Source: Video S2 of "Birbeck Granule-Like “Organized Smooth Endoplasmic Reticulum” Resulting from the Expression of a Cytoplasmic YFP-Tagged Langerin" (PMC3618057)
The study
Langerin is a transmembrane lectin of Langerhans cells, needed to make their Birbeck granules. The authors express Langerin fused to YFP in the human melanoma line M10, with the tag at either end of the protein, and compare where the fusion proteins are and how they behave, using live imaging, photobleaching and electron microscopy.

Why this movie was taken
It comes from the photobleaching (FRAP) experiments, on cells stably expressing Lang-YFP, with YFP at the C-terminal end (luminal or extracellular side). Companion movies show cells with the tag on the cytosolic end. The grey signal is YFP fluorescence, the only marker. Spinning disk microscope, 100x objective; stacks of 4 to 6 planes about every 1.6 s. In these experiments a chosen region, for Lang-YFP the pericentriolar region, is bleached in about 75 ms after the first 5 to 12 images, then followed for 120 to 200 s. Single panel; no printed clock or scale bar. Whether frames are single planes or projections, and the exact bleach time and place here, are not stated.

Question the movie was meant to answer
How is Lang-YFP distributed in living cells, and how does its fluorescence behave over time?

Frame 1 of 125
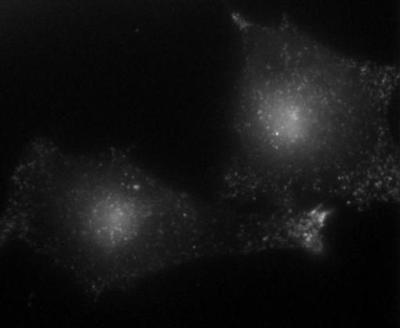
Two spread M10 melanoma cells stably express Lang-YFP, and the signal maps where this lectin sits in their membranes. Langerin is a type II membrane protein: its short N-terminus faces the cytosol, while its C-terminal carbohydrate-binding domain, here carrying YFP, faces the organelle lumen or, at the surface, the outside. From other work, Langerin cycles between the plasma membrane and Rab11-positive recycling endosomes near the centrioles, where Birbeck granules form in Langerhans cells. Bleaching the pericentriolar pool asks whether unbleached Langerin arrives from elsewhere to replace it. YFP is also dimmed by acid, so a luminal tag may under-report acidic endosomes and favour near-neutral compartments and the surface.

At this moment each cell holds Lang-YFP in a central concentration, probably the pericentriolar recycling compartment, with small puncta scattered out to the margins. The puncta fit endosomes or transport vesicles, although some could be surface clusters. The smooth central glow may mix ER or surface protein with out-of-focus light from the thick cell body. Lang-YFP is also dense at the tip of one cell's long extension, where streaks suggest folded or ruffled membrane packed with vesicles. Neither centre shows an obvious bleached gap, so this is probably the pre-bleach state; one frame cannot show traffic.

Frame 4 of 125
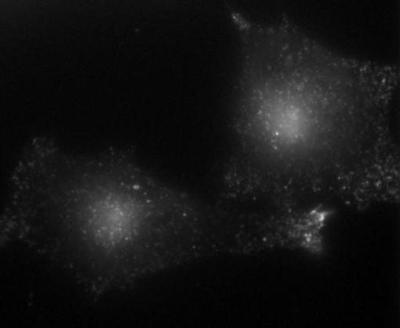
Lang-YFP-bearing compartments are already in motion, while the larger distribution holds steady over these roughly 5 s. In the tip of the long extension, the puncta change arrangement from frame to frame and three compact spots now stand out toward its base side, yet the streaked edge keeps its shape. Vesicles shifting within a fairly stable membrane fold, probably by short motor-driven steps and jostling, would produce this. Spots moving through focus could look the same, so I would not call it fusion or delivery.

Not every carrier moves: the brightest punctum beside the upper cell's centre stays in place, as does one near the lower cell's centre. These may be tethered or larger endosomes, between transport steps.

Both central pools remain, with no abrupt local loss, so the targeted bleach has not visibly happened. Their slight overall dimming is better explained by imaging-induced bleaching or focus than by Langerin leaving.

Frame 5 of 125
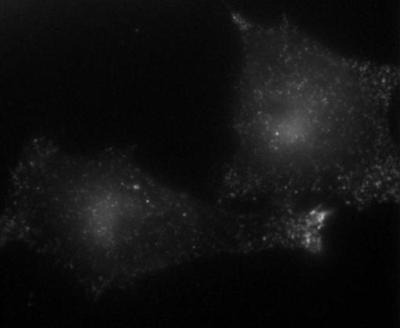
The central Lang-YFP in both cells has just been photobleached, most likely by the targeted pulse. Within one interval of about 1.6 s, much of each pericentriolar glow disappears. The upper cell loses mostly the part facing away from the lower cell, while the lower cell loses mostly the part facing its long extension. Langerin itself should still be there, with its YFP destroyed. Two cells would hardly export or acidify this pool together so quickly, and a lamp or focus change should not spare the marginal puncta and extension tip, which stay bright.

The bright puncta beside both centres also survive, so they probably lay outside the bleached zones. Each centre keeps a dim, off-centre glow: unbleached compartment, ER or surface protein, or out-of-focus light. It is too early to call it recovery.

In the tip, the three spots have given way to an elongated cluster, so carriers or membrane there keep rearranging. The surviving peripheral pool could now supply fluorescent Langerin to the centre.

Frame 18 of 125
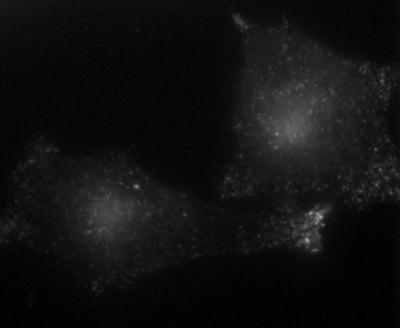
Over about 21 s since the bleach, fluorescent Lang-YFP appears to be spreading back into the bleached centres, so at least part of the pericentriolar pool is mobile. The lower cell's lopsided remnant has become rounder, filling toward its extension, and the upper cell's glow reaches farther into the side it lost. Recovery is gradual and partial, without bright carriers seen streaming inward. Langerin may be diffusing from neighbouring unbleached membrane, including ER or surface, or arriving in carriers too small or dim to follow. Some YFP could also have recovered from reversible darkening.

The brightest punctum beside each centre barely moves, supporting a tethered or larger endosome, while a second one in the lower cell vanished within about 3 s, by leaving focus or moving away.

The extension tip stays rich in Lang-YFP, but its elongated cluster has broken into short streaks and a compact spot: local membrane and vesicle rearrangement, with no visible export toward the centre.

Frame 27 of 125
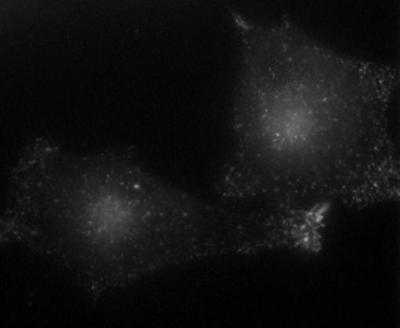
Lang-YFP continues to refill the pericentriolar region about 35 s after the bleach, but slowly. Over these 14 s or so the bleached side of both centres gains on its unbleached surroundings, most clearly in the lower cell, where the glow fills out toward the extension into a rounded core. The return stays partial, between a third and two-fifths of the lost contrast. It fits unbleached Langerin exchanging into the central compartment. The crisper look of the last image is weak evidence for gathering at the core, because the whole image brightens in two sudden steps, the second at its last frame. No carrier can be followed inward, so the source remains unresolved.

The brightest punctum beside each centre still holds its place, which strengthens the case for tethered or larger endosomes.

At the extension tip, the outer streaks lengthen and sharpen into a finger-like fold, mostly in the first half of the interval, and then persist. This is probably actin-driven ruffling that carries Lang-YFP-bearing membrane, or tilts it into focus. Behind it, one compact spot stays near its earlier position while the small spot at the margin disappears, so local rearrangement continues within a Langerin-rich tip.

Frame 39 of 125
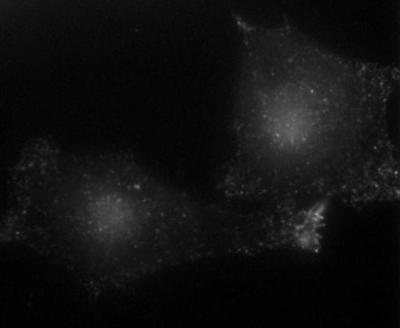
Recovery of Lang-YFP in the pericentriolar region has slowed until it is hard to see, but it has not stopped. About 54 s after the bleach both central glows look nearly as they did some 19 s earlier, yet measured against each cell's unbleached regions the bleached zones have gained a little more, to roughly half of the lost contrast. Quickly exchangeable Langerin is probably still re-equilibrating, while slight dimming from continued imaging hides the gain in plain brightness. This is not yet a plateau.

The long-lived punctum beside each centre stays put, though the lower cell's dims and stretches slightly. In the upper cell, a bright punctum appears on the far side of the centre within about 3 s, so a vesicle probably arrived there or moved into focus.

The extension tip remodels most. Its compact inner spot gives way to a diffuse patch, the finger-like fold softens, and short spikes now line the edge, with a new bright spot at one corner late in the interval. Continued ruffling, with vesicles shifting beneath, would explain this; neither secretion nor uptake is shown.

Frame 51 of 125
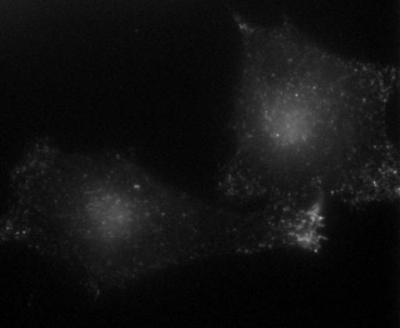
The pericentriolar Lang-YFP pool is still regaining signal, but slowly. About 74 s after the bleach both central glows look little changed from 19 s earlier, yet compared with each cell's unbleached regions the bleached zones have gained a little further, to about half or slightly more of the lost contrast. This fits a fraction that has largely exchanged, plus Langerin that exchanges slowly or is retained. The last image is briefly brighter throughout, so its stronger glow alone is not evidence of recovery.

The long-lived punctum beside each centre remains. The spot that had appeared across the upper cell's centre dims by about a third within several seconds, then persists and drifts only slightly, so that carrier seems to have paused rather than passed through. A second punctum appears near it at the end of the interval, arriving or rising into focus.

At the extension tip, the finger-like fold shortens and swings to a steeper angle, a bright spot forms on the outer edge about halfway through and stays, and the diffuse patch resolves into branching streaks. Near the end, a thin, bent spike shoots from the edge within about 1.6 s. Actin-driven protrusion and ruffling probably reshape this Langerin-rich membrane, while the corner spot holds its place. A short bright streak also appears among the upper cell's marginal puncta and persists, perhaps clustered vesicles or an elongated endosome; fusion is not shown.

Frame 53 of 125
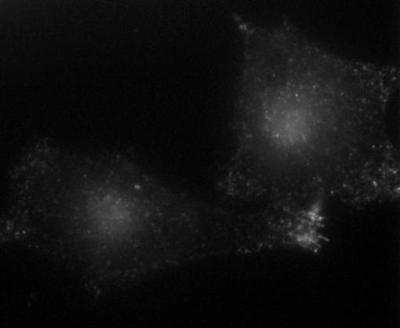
The lower cell keeps remodelling the edge of its Langerin-rich extension tip on a scale of seconds, while the pericentriolar pools stay essentially unchanged over these roughly 3 s; both dim slightly only because the whole image does. One short, bent spike at the edge straightens and reaches slightly farther outward, and the branching streaks behind it blur into a denser patch. Actin pushing or tilting a narrow membrane protrusion would explain the spike, and Lang-YFP along it suggests that some of the tip signal is at the cell surface, not only in vesicles. An elongated carrier lying at the edge could look similar.

Nearer the upper cell, signal at the base of the fold condenses into a few compact spots, probably through membrane folding or vesicle clustering; a slight focus change could contribute. The corner spot and the long-lived punctum beside each centre hold their places. So local rearrangement at the tip continues without visible transport to the centres.

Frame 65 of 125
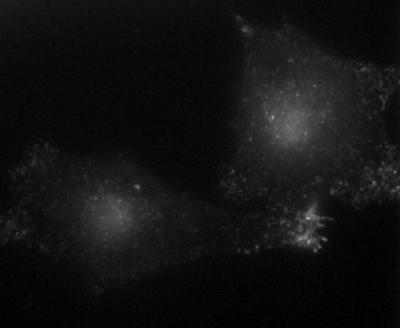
The lower cell is extending a thin, straight spike from its Langerin-rich tip, most likely a filopodium pushed out by bundled actin. It grows out from the bright spot on the edge, at the base of the fold, and lengthens over roughly the last 18 s, well past the surrounding margin. Lang-YFP along it strengthens the case that some tip Langerin lies in the plasma membrane, with its YFP facing outside; a tubular carrier inside the spike is less likely but possible. The earlier edge spike meanwhile shortens to a compact blob, by retracting or tilting, so protrusions here turn over within seconds. The corner spot stays put.

In the upper cell, a bright punctum appears beside the centre within about 3 s and persists, while the long-lived punctum close by dims in place. A carrier probably arrived or rose into focus; its route is not visible. Any further gain of the pericentriolar glows on their surroundings is small, about 96 s after the bleach, so the remaining exchange is slow.

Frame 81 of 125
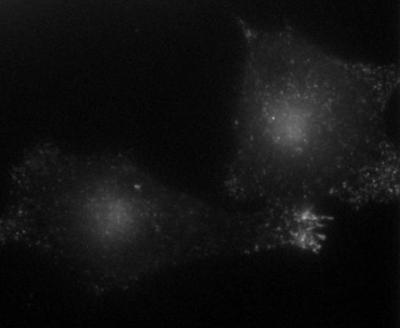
The lower cell's filopodium has stopped lengthening but is held out: over these roughly 26 s its tip stays nearly where it was, while its outer part becomes brighter than its base. Actin assembly at the tip is probably now balanced by rearward flow, with Lang-YFP uneven along the membrane. Beside it, the finger-like fold shrinks gradually into a compact, bright patch, as expected if a ruffle folds back or tilts. From about halfway, several short, roughly parallel spikes become clearer along the edge, and the compact blob there broadens. The tip thus swaps one broad fold for several narrow protrusions without visibly losing its Langerin-rich membrane.

In the upper cell, a punctum brightens on the far side of the centre early on and fades within several seconds, fitting another small carrier passing through focus. The long-lived puncta remain. Both pericentriolar glows show no clear further gain about 122 s after the bleach, so any remaining exchange is slow or offset by imaging-induced bleaching.

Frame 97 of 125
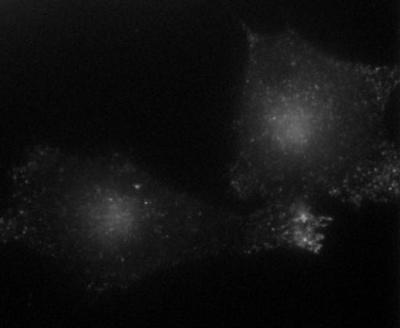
The lower cell keeps its filopodium extended for another 26 s or so, its end barely moving, so assembly and rearward flow still seem balanced. A short second spike becomes clear beside it, while the spikes farther along the edge blunt into broader lobes. Behind them, the folded patch condenses into a star-like spot with haze toward the upper cell, and a compact spot brightens deeper in the tip from about two-thirds of the way through. Membrane folding out of the focal plane and vesicle clustering could both contribute.

Near the lower cell's centre, two bright puncta appear about halfway through, within some 2 s of each other: one at the rim of the central glow, one on the extension-facing side. Both stay nearly fixed and dim by the end: probably carriers that arrived or rose into focus, then paused. Their origins are not visible. The upper cell's more recent bright punctum loses much of its contrast in place and the older one beside it keeps weakening, by bleaching, defocus or loss of cargo.

The upper cell also begins to draw in the corner of its margin nearest the lower cell, and puncta there crowd together, as expected if that edge retracts.

Neither pericentriolar glow clearly gains signal about 147 s after the bleach, so the centres show no resumed recovery despite continuing local carrier movement.

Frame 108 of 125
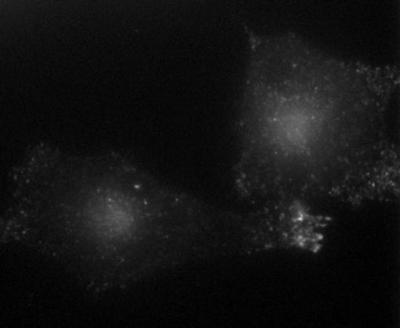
The lower cell keeps its filopodium out for another 18 s or so, with little change in reach, but Lang-YFP along the shaft becomes more beaded, leaving a bright end set apart from a dimmer stretch. Uneven membrane width, Langerin clustering or a shaft dipping out of focus could each explain this. The neighbouring short spike persists, and the broader edge lobes round up into compact bright ends, probably as the protrusions fold or blunt. Behind them, the star-like patch becomes a hooked streak, and the deeper compact spot peaks early, then gives way to a pair of spots: vesicles or folds regrouping, with fission not shown.

The upper cell's brighter punctum beside the centre, the later arrival, holds its place and briefly looks double, probably as a neighbour comes into focus; the original long-lived one has become hard to pick out. Another punctum becomes clear across the centre from about the middle of the interval and stays, fitting a carrier arriving or entering focus. The corner of the upper cell nearest the lower cell keeps drawing in, with its puncta gathered into a tight cluster.

Both pericentriolar glows show no clear gain over this interval, about 165 s after the bleach, consistent with a slowly exchanging or retained pool, although imaging-induced bleaching could mask slow return.

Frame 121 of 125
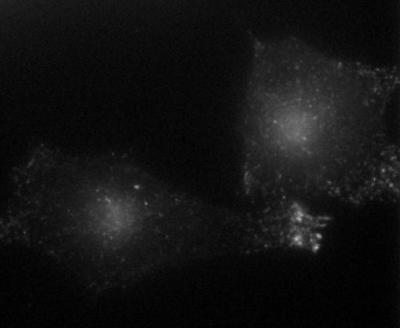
The upper cell keeps drawing in or folding the corner of its margin nearest the lower cell: over these roughly 21 s, Lang-YFP puncta clustered there line up into a narrow band along the edge, already clear by the middle of the interval and tighter by the end. Actin-driven edge retraction probably does this, because the neighbouring margin and the pointed corner farther off also withdraw, and the central pool with its puncta shifts slightly away from that margin. Puncta leaving focus could contribute. On the side of its centre facing the lower cell, a punctum becomes clear early in the interval and persists, fitting a carrier that arrived or rose into focus and then paused.

The lower cell's filopodium keeps its reach, but its separated bright end merges into a more even shaft. The earlier beading was therefore transient, from shifting Langerin or focus, not a break. Behind it, the hooked streak resolves into several spots while the edge lobes stay compact.

About 186 s after the bleach, the lower cell's central glow may have gained slightly more, depending on which unbleached region it is compared with; the upper cell's cannot be judged closely because its pool is moving. This fits early partial exchange followed by slow exchange or retention.

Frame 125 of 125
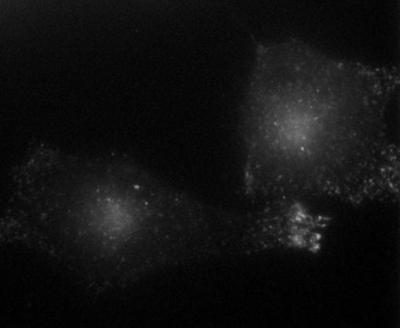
The upper cell gains another Lang-YFP carrier beside its pericentriolar pool. On the side facing the lower cell, a punctum absent at the start appears within about 1.6 s, brightens over the next 3 s and stays, while the slightly more central one dims in place. It appears without a visible path, so it either arrived from another plane or rose into focus; one carrier turning into the other is not shown.

In the lower cell, the filopodium keeps its reach, but a bright bead forms near its base and persists as the outer shaft dims. Langerin clustering, membrane folding or a vesicle at the base could explain this. Behind it, compact spots loosen into a diffuse patch, and the outer lobe becomes hooked.

Neither central glow clearly gains signal by about 192 s after the bleach. The movie therefore ends with active local traffic but only partial apparent recovery, with imaging-induced bleaching leaving the size of any immobile fraction uncertain.

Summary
In these two M10 cells, Lang-YFP occupies a central pool, probably pericentriolar recycling endosomes, plus scattered puncta and a dense patch at the tip of the lower cell's extension. From other work, Langerin cycles between such endosomes and the surface (PMC7227008). At about 6 s (frame 5) both central pools were abruptly bleached, losing about half their signal in the bleached zones, while peripheral signal survived. The bleached parts then partly refilled, fastest in the first 30–40 s, as expected if unbleached Langerin exchanged in. Measured against unbleached parts of the same cells, they had regained roughly half of the lost contrast by about 75 s (frame 50). Later change was slow: the lower centre may have gained somewhat more by the end, near 198 s, while the upper one could not be followed closely because the pool shifted. Some puncta beside the centres held their places for tens of seconds or longer, while others appeared or faded within seconds. The extension tip never rested: its broad fold shrank and drew back, a filopodium grew between about 85 and 105 s and persisted, and shorter spikes came and went, probably driven by actin. The tip stayed rich in Lang-YFP, with no visible export toward the centre.

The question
The movie answers partly. Distribution is clear: a central concentration, small puncta reaching the margins, and an extension tip rich in Lang-YFP (frame 1), with spikes suggesting some surface protein (frames 53, 65). A luminal tag may under-report acidic compartments. Behaviour is clear in outline: sudden central loss (frames 4–5), refilling that slows (frames 18 to 51), then little certain gain (frames 65–125). This supports a mobile fraction plus a slower or retained one. In the companion movie with the tag on the cytosolic end (Video S3), by contrast, a large bleached body stays dark to the end and the puncta hardly move. The size of either fraction here is uncertain: cell-free background brightens by about 30% after frame 40 while unbleached cell regions stay level, so the display may have been rescaled or stray light may have grown, and only comparison within a cell is safe. Reversible YFP darkening (known for such proteins, PMC4169462) and focus also remain possible contributors. Nor does it show the source: no carrier was followed into the centre.

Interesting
1. The lower cell keeps Lang-YFP dense at one extension tip throughout. This could be local recycling to an active edge, or simply folded membrane. The enrichment is certain, the cause is not. A general membrane dye would correct for folding; surface anti-GFP labelling and bleaching the tip itself would test exposure and turnover.

2. A punctum beside the lower cell's centre stays bright and nearly fixed from frame 1 to 125, while the upper cell's counterpart fades slowly in place and is outshone by a later arrival (frame 62). The persistent one may be a tethered, near-neutral endosome. I am confident of its persistence, less of its identity. Rab11 and lysosomal markers, nocodazole and electron microscopy of the same punctum could identify it and show whether it contains Birbeck granules.

3. The upper cell withdraws on one side. Its pointed corner farthest from the neighbour slides inward through most of the movie; from about 110 s the corner nearest the neighbour, and later the margin between them, follow, puncta gather into a band along the edge, and the central pool shifts slightly away. Retraction is fairly certain; its cause could be normal migration or light damage. Unbleached and low-light controls, with an actin or adhesion marker, would distinguish them.

